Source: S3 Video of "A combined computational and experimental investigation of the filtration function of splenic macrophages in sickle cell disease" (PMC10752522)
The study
The authors combine microfluidic experiments with particle-based simulations to study how red blood cells (RBCs) from sickle cell disease patients adhere to macrophages under flow, at normal and low oxygen. Macrophages are human THP-1 cells differentiated with PMA and loaded into a PDMS-glass flow channel; RBCs are washed, opsonized with IgG and suspended in PBS.

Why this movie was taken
It is one of the experiments used to calibrate the strength of RBC-macrophage adhesion in the model, by changing the flow on cells already attached. It shows paired sickle RBCs under normoxia (gas mixture 20% O2, 5% CO2, balance N2) at 37°C. Single panel, grayscale images from an inverted microscope, with no fluorescent marker described. Macrophages in the experiments are about 16-22 µm in diameter. No clock, scale bar or flow speed is printed in the frames supplied; frame interval and flow direction are not stated. Many of the file's frames are repeats.

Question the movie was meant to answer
How do paired sickle RBCs in contact with a macrophage behave under flow in normoxia, and how firmly are they held?

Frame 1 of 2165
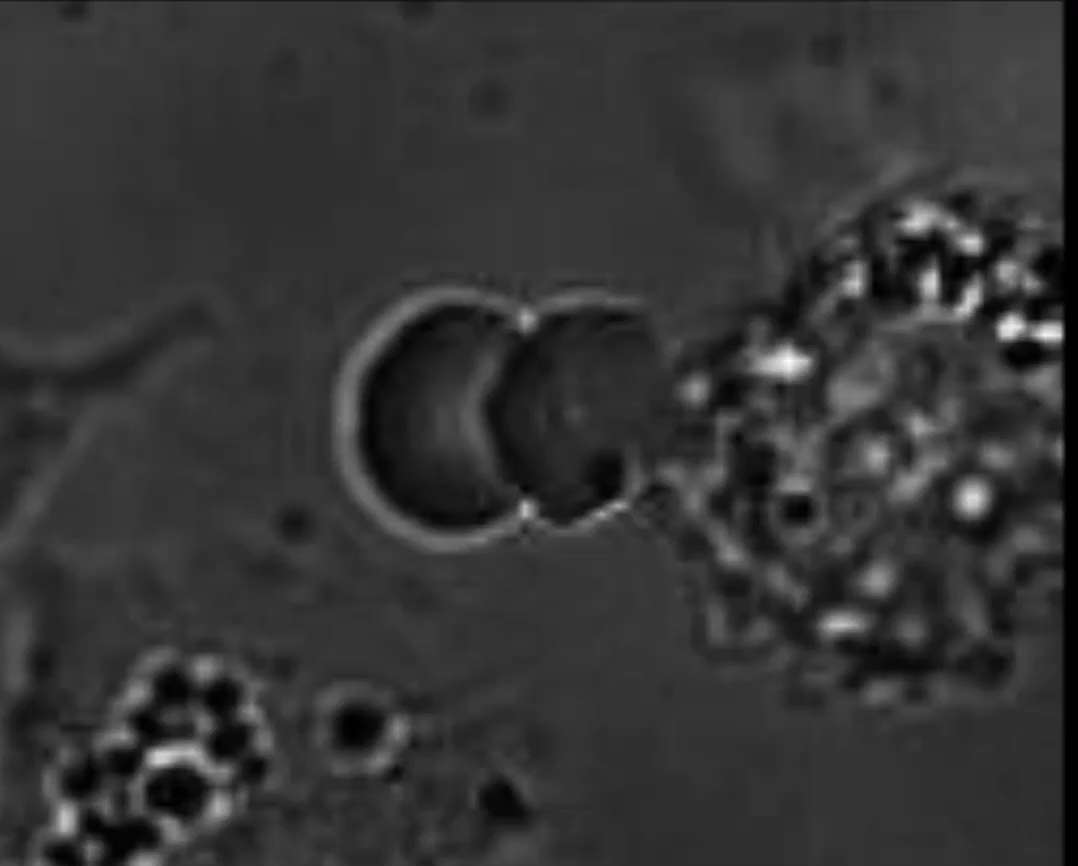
A THP-1 macrophage, standing in for a red pulp macrophage of the spleen, is holding a sickle red cell at its margin, and that cell is joined to a second one on the side away from the macrophage. In the spleen, such macrophages catch and clear aged, stiff or antibody-coated red cells. Here IgG on the red cells can engage Fcγ receptors, and those bonds must bear the drag of flow; in other work, receptor clustering drives actin to wrap the target. Changing the flow on attached cells tests how much load the contact carries. The outer cell has no visible contact with the macrophage, so its load should pass through the red cell junction and then the inner cell's bonds.

Both red cells have smooth, rounded outlines without spikes or sickle points, which fits oxygenated haemoglobin S that is largely unpolymerized, though shape alone does not prove normal stiffness. They meet along a curved border, so they are either pressed together or partly overlapping. The inner cell's edge fades into the macrophage's ruffled, granule- and vacuole-rich margin, and a small dense spot near this contact may be a local membrane fold or tether point. No engulfment is evident, and one frame cannot show flow direction or bond strength.

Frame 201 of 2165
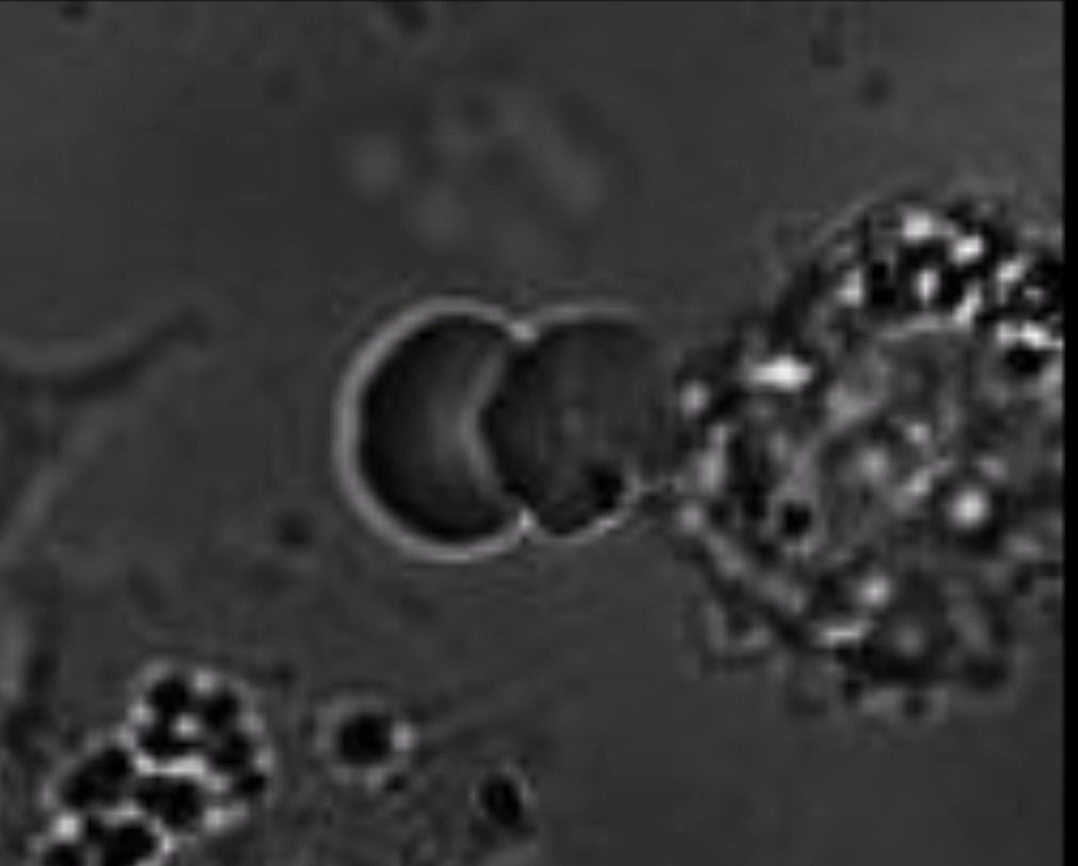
The contact holds over this interval: the sickle red cell pair stays at the macrophage's margin, with no detachment, clear rotation or engulfment. Just beside the inner cell's dense spot, the macrophage border looks slightly drawn back, and a short, thin strand now spans the gap more distinctly. This favours the earlier idea of a tether, perhaps a membrane tube or a filopodium-like process carrying FcγR-IgG bonds, though a small focus change could also sharpen it. The rest of the inner cell's facing edge remains too faint to rule out wider contact.

An out-of-focus body, probably a cell or clump above this plane, sits still over the macrophage's flank for the first two-thirds of the interval, then is carried off toward the outer red cell. Either it came loose or flow began to act on it; both place the pair downstream, so drag pulls on the contact. Neither red cell shifts or elongates as it passes, so the load is probably modest. The macrophage's vesicles and granules shift subtly without forming a phagocytic cup around the inner cell.

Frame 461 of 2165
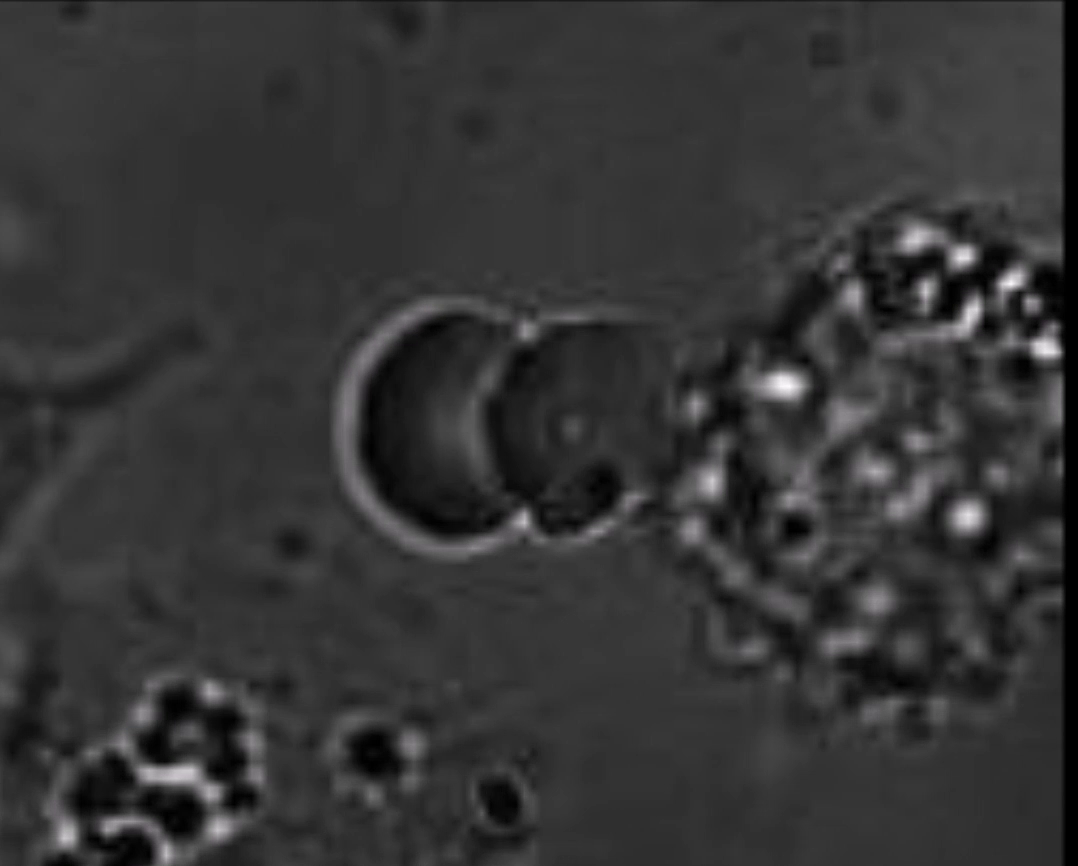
The adhesion is still holding, but the inner sickle cell's membrane appears to be reshaping near the tether. The small dense spot there broadens gradually into a larger dark patch along the nearby cell margin, most clearly late in the interval. Local tension from the IgG-FcγR-rich contact may be puckering or tilting the membrane there, though a slight focus shift could exaggerate it. The strand still reaches the macrophage but looks shorter and less distinct, so there is no sign of it being drawn out by force.

The out-of-focus body keeps drifting past the pair and away from the macrophage until it nears the field edge, supporting flow in that direction and a pulling load on the contact. The angular border between the two red cells becomes a smoother curve and moves slightly toward the macrophage. This suggests a small change in their overlap or pressing, with no loosening of their junction. The macrophage still forms no visible cup.

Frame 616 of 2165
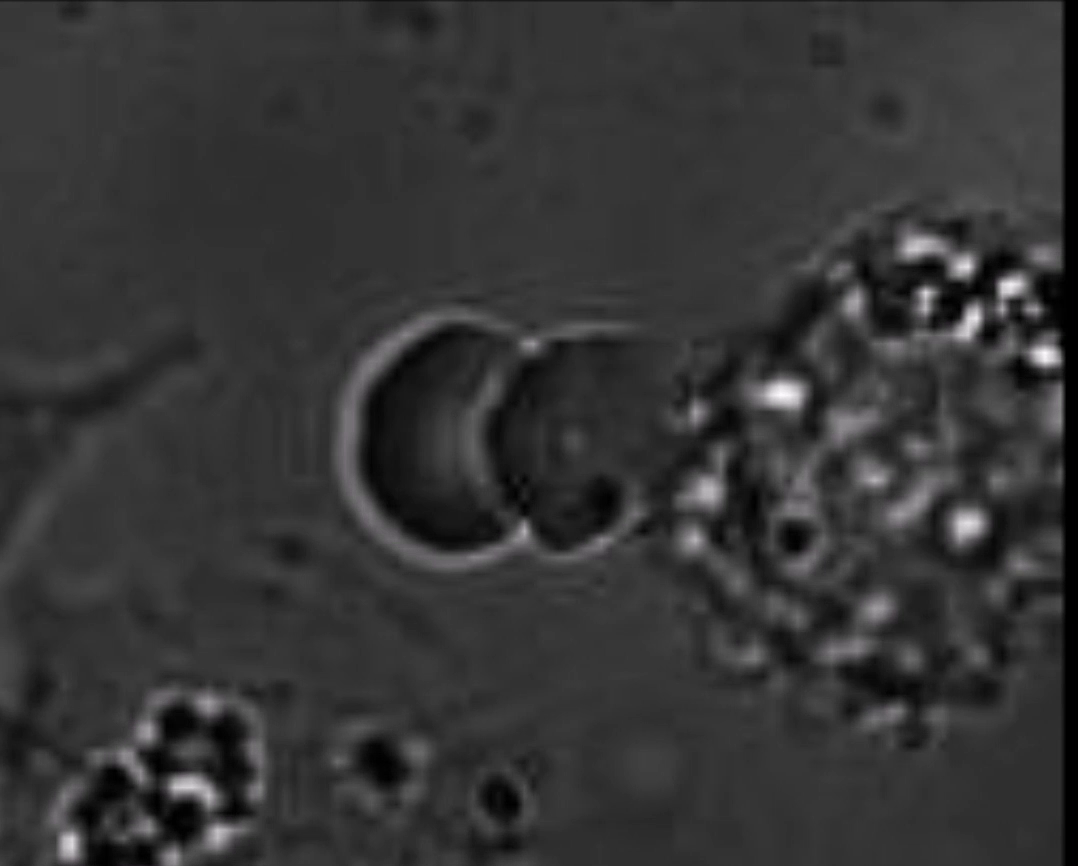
The contact is still bearing whatever load the flow applies: the sickle pair keeps its place against the macrophage, and the small shift of both is shared by the surrounding cells and debris, so it is field drift and not slippage. Neither red cell peels away, rolls or stretches.

The inner cell makes the only local change. Its free margin near the tether bulges slightly further out, and the dark patch becomes a more compact spot close to the edge. This argues against the patch as a steadily growing pucker. A small tilt or relaxation of a flexible membrane, or a focus change, explains it as well as pulling by IgG-FcγR bonds does.

A faint out-of-focus body also appears to move away from the macrophage, then barely advances. If so, local flow is probably slow, and this hold sets only a weak lower limit on bond strength. The macrophage's granules and vacuole keep their arrangement, with no cup forming around the inner cell.

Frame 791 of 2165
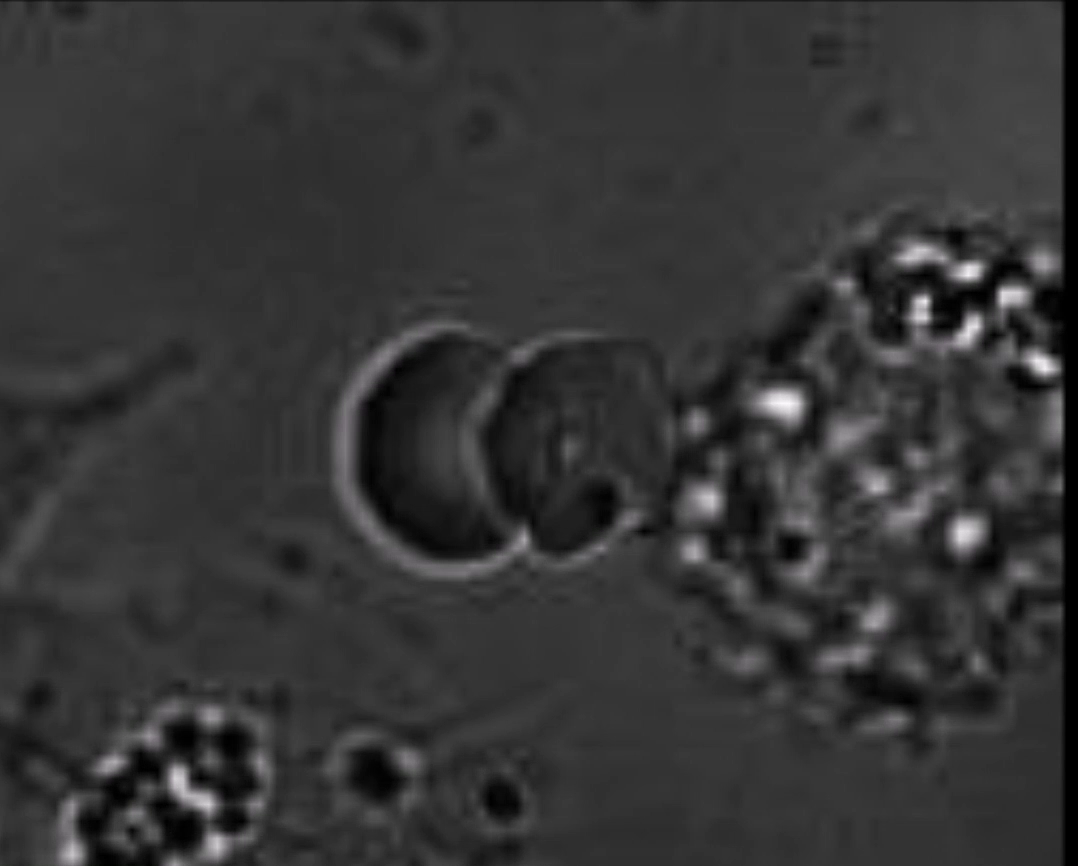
The inner sickle cell is still held, but its attachment now looks more like a small anchor than a broad contact. Late in the interval its macrophage-facing membrane, previously lost in the macrophage's margin, emerges as a smooth, rounded edge, with a narrow gap over much of its length in this plane. The short strand beside the dark spot still bridges to the macrophage. A few clustered IgG-FcγR bonds there could carry most of the load, though contact above or below this plane remains possible.

The cell may have tilted or partly peeled away around this anchor, but nearby debris also changes sharpness, so refocusing may simply have revealed an existing gap. The dark patch lengthens, compacts and lengthens again toward the red cell junction, which fits a flexible fold tilting better than steady pulling. The pair neither separates nor moves clearly away, and the macrophage extends no cup around the exposed edge.

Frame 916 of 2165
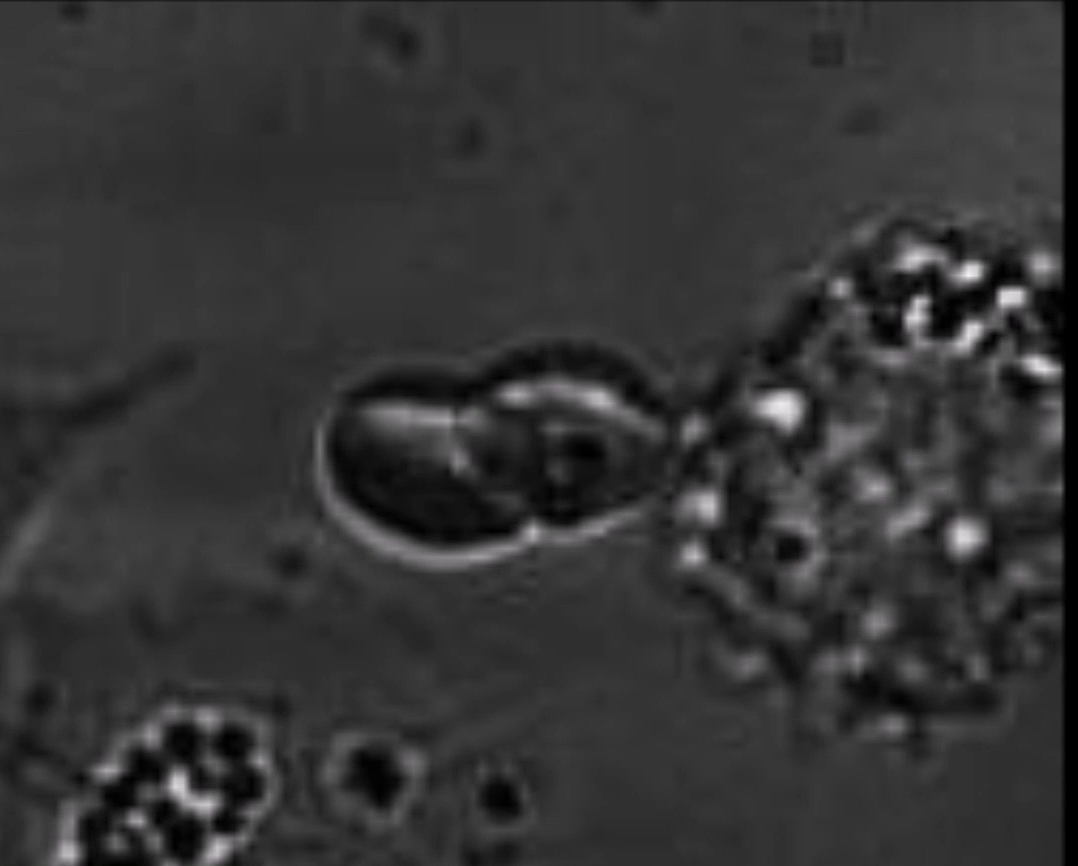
The sickle pair now responds abruptly to a rise in flow. One free edge darkens slightly as the discs begin to tilt; then long streaks, probably cells swept past above this plane, cross the fluid for the first time, and both red cells narrow by about a quarter. Surrounding debris keeps its sharpness, so refocusing cannot explain it. The dark spot shifts toward the inner cell's middle and the narrowing far exceeds the lengthening, so much of this is probably the flexible discs turning edge-on, with some stretch.

The pair is first pulled roughly 1.5 µm away from the macrophage, taking a typical macrophage size, then draws most of the way back within a few captured images and holds. That recoil means something elastic still joins it to the macrophage, probably stretched red cell membrane held by IgG-FcγR bonds. The inner cell's macrophage-facing end is now much narrower, though still blunt, and it settles against the margin away from the earlier strand, which is no longer distinct. That weakens my guess that the strand's site carried most of the load. The red cell junction also holds, passing drag from the outer cell inward. The macrophage itself neither shifts nor visibly deforms.

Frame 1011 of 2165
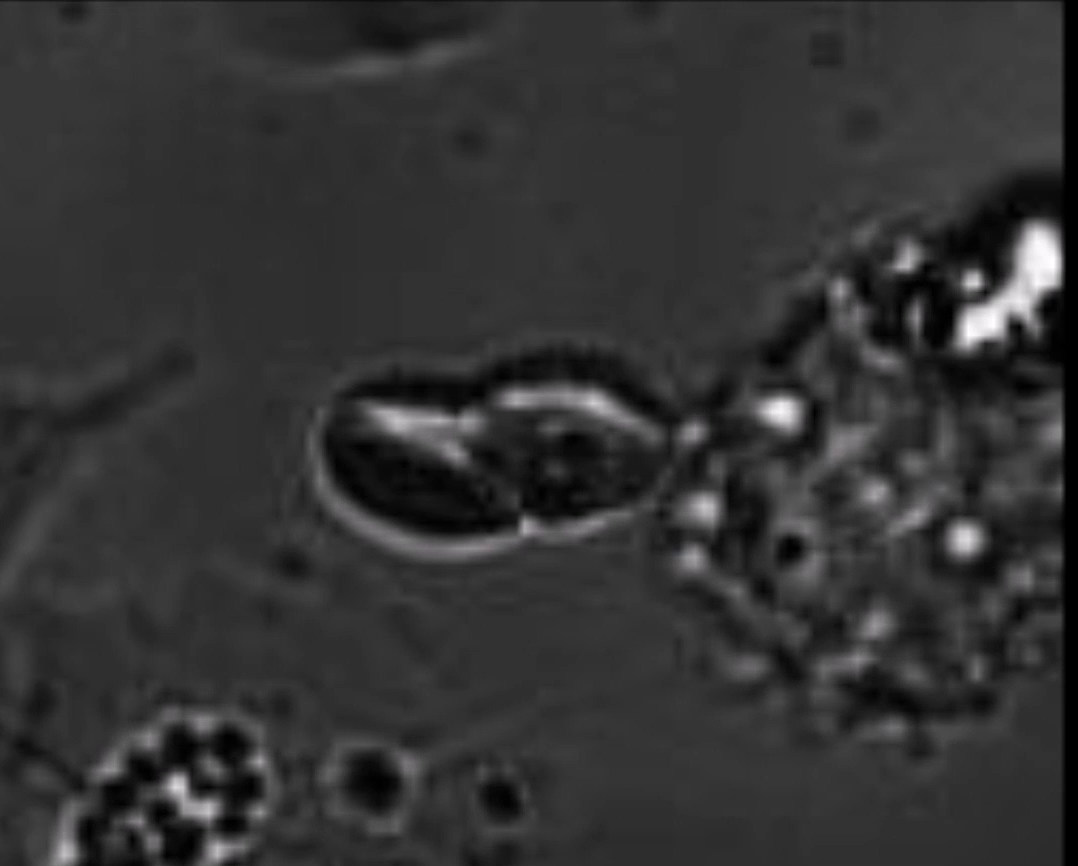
The sickle pair keeps bearing the load in its narrowed shape, with no further recoil and no creep away from the macrophage. The inner cell's end stays narrow but blunt against the same stretch of margin, so the bonds there, probably IgG-FcγR, and the red cell junction appear to be in balance with drag. Streaks keep crossing the fluid, so the flow that turned the pair is still on. The main adjustment comes early and is small: a ridge in the outer cell sharpens beside the junction, then largely persists. The flexible membrane is probably folding or tilting there as drag passes between the cells. By the end the pair is very slightly slimmer and the inner cell's dark spot is less distinct, which fits a little more turning or stretch.

At the last moment a strongly refracting body appears over the macrophage's upper flank, and another at the field edge. The rest of the macrophage's granules keep their arrangement, so the first is more likely a cell or clump arriving overhead than the macrophage remodelling. Whether it is passing or sticking cannot be told yet.

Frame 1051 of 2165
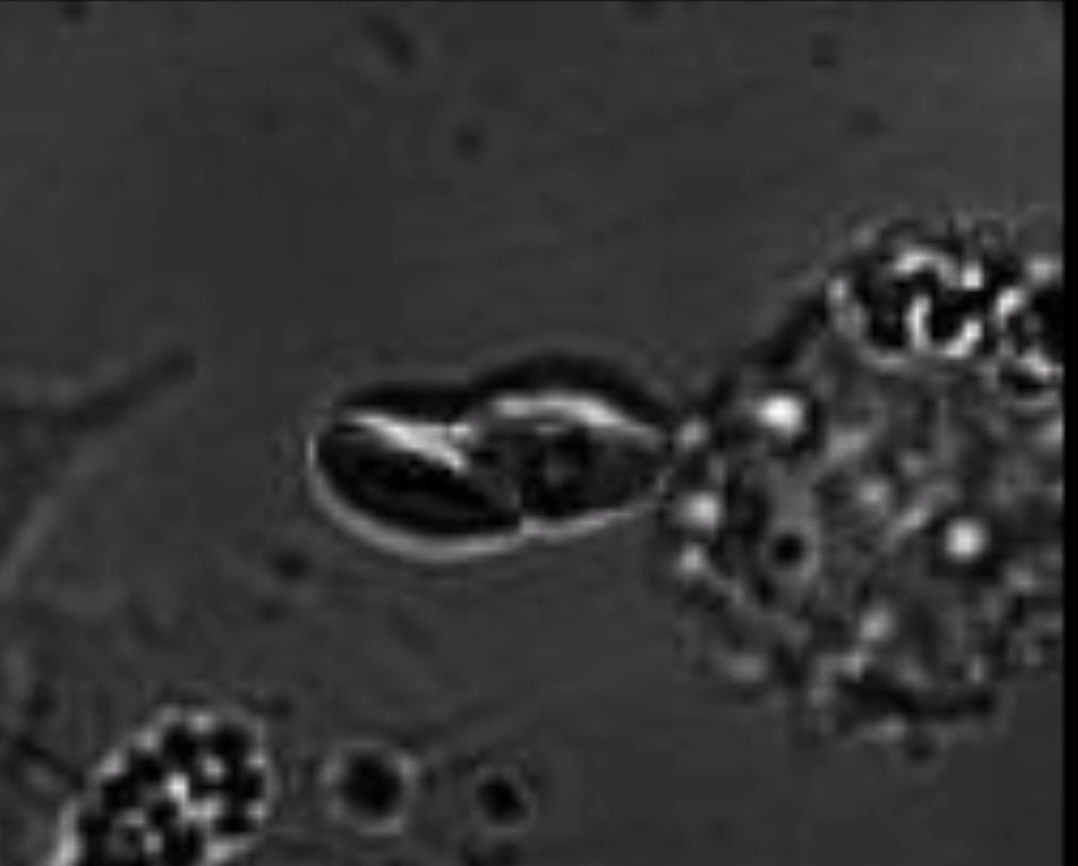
The contact survives a disturbance: the body over the macrophage's upper flank clears within the first part of the interval without pulling the sickle pair off. The macrophage's coarse granular region reappears there and stays steady, which supports a cell or clump passing overhead and argues against macrophage remodelling or firm capture. Long, blurred streaks then extend from that flank past the pair, and the other body at the field edge travels the same way until it leaves. Flow therefore still runs away from the macrophage, and the streaks suggest faster movement than the earlier slow drift, fitting the proposed rise in load.

As the bodies pass, the outer red cell slims slightly and its ridge lies closer to the pair's long axis, then mostly holds. Its flexible membrane is probably turning or folding a little further under drag. The inner cell stays tapered to the same macrophage contact and the junction stays closed, so the bonds, probably IgG-FcγR, show no sign of yielding.

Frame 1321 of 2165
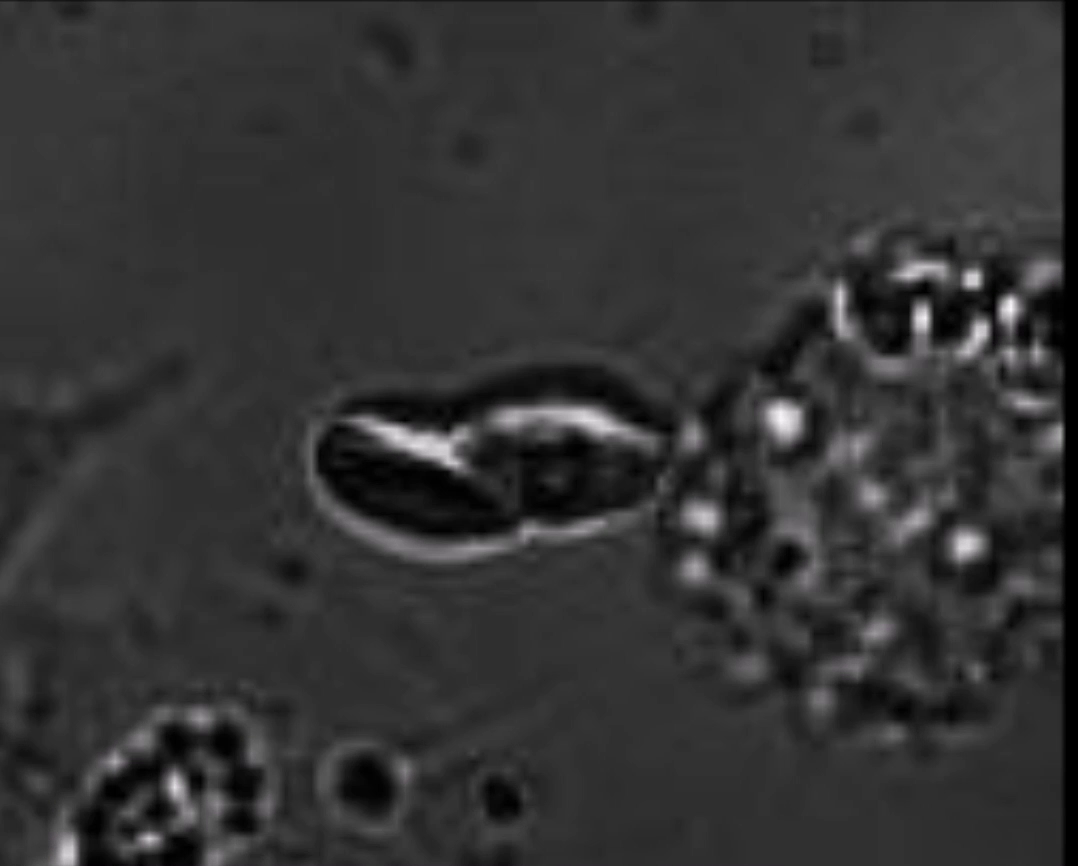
The contact has settled into a steady hold: the sickle pair keeps its narrowed shape, with almost no creep away from the macrophage, no recoil and no gap at the red cell junction. Only the outer cell slims a little more early on before its outline steadies. Other work shows that red cell membranes usually take up a new shape within seconds of a load change, so a constant outline fits drag balanced by elastic tension and by the bonds at the inner cell's narrow end. Individual IgG-FcγR bonds probably break and re-form there while enough stay closed to share the load. Repeated frames and an unknown frame interval prevent turning this into a bond lifetime.

Long, faint streaks cross the fluid on both sides of the pair throughout the interval, probably cells moving fast above this plane, so the flow is on for the whole of this hold. The ridges along both cells then vary only slightly, so the extra turning of the outer cell has stopped. The macrophage keeps its granules and vacuole in place and extends no cup around the inner cell.

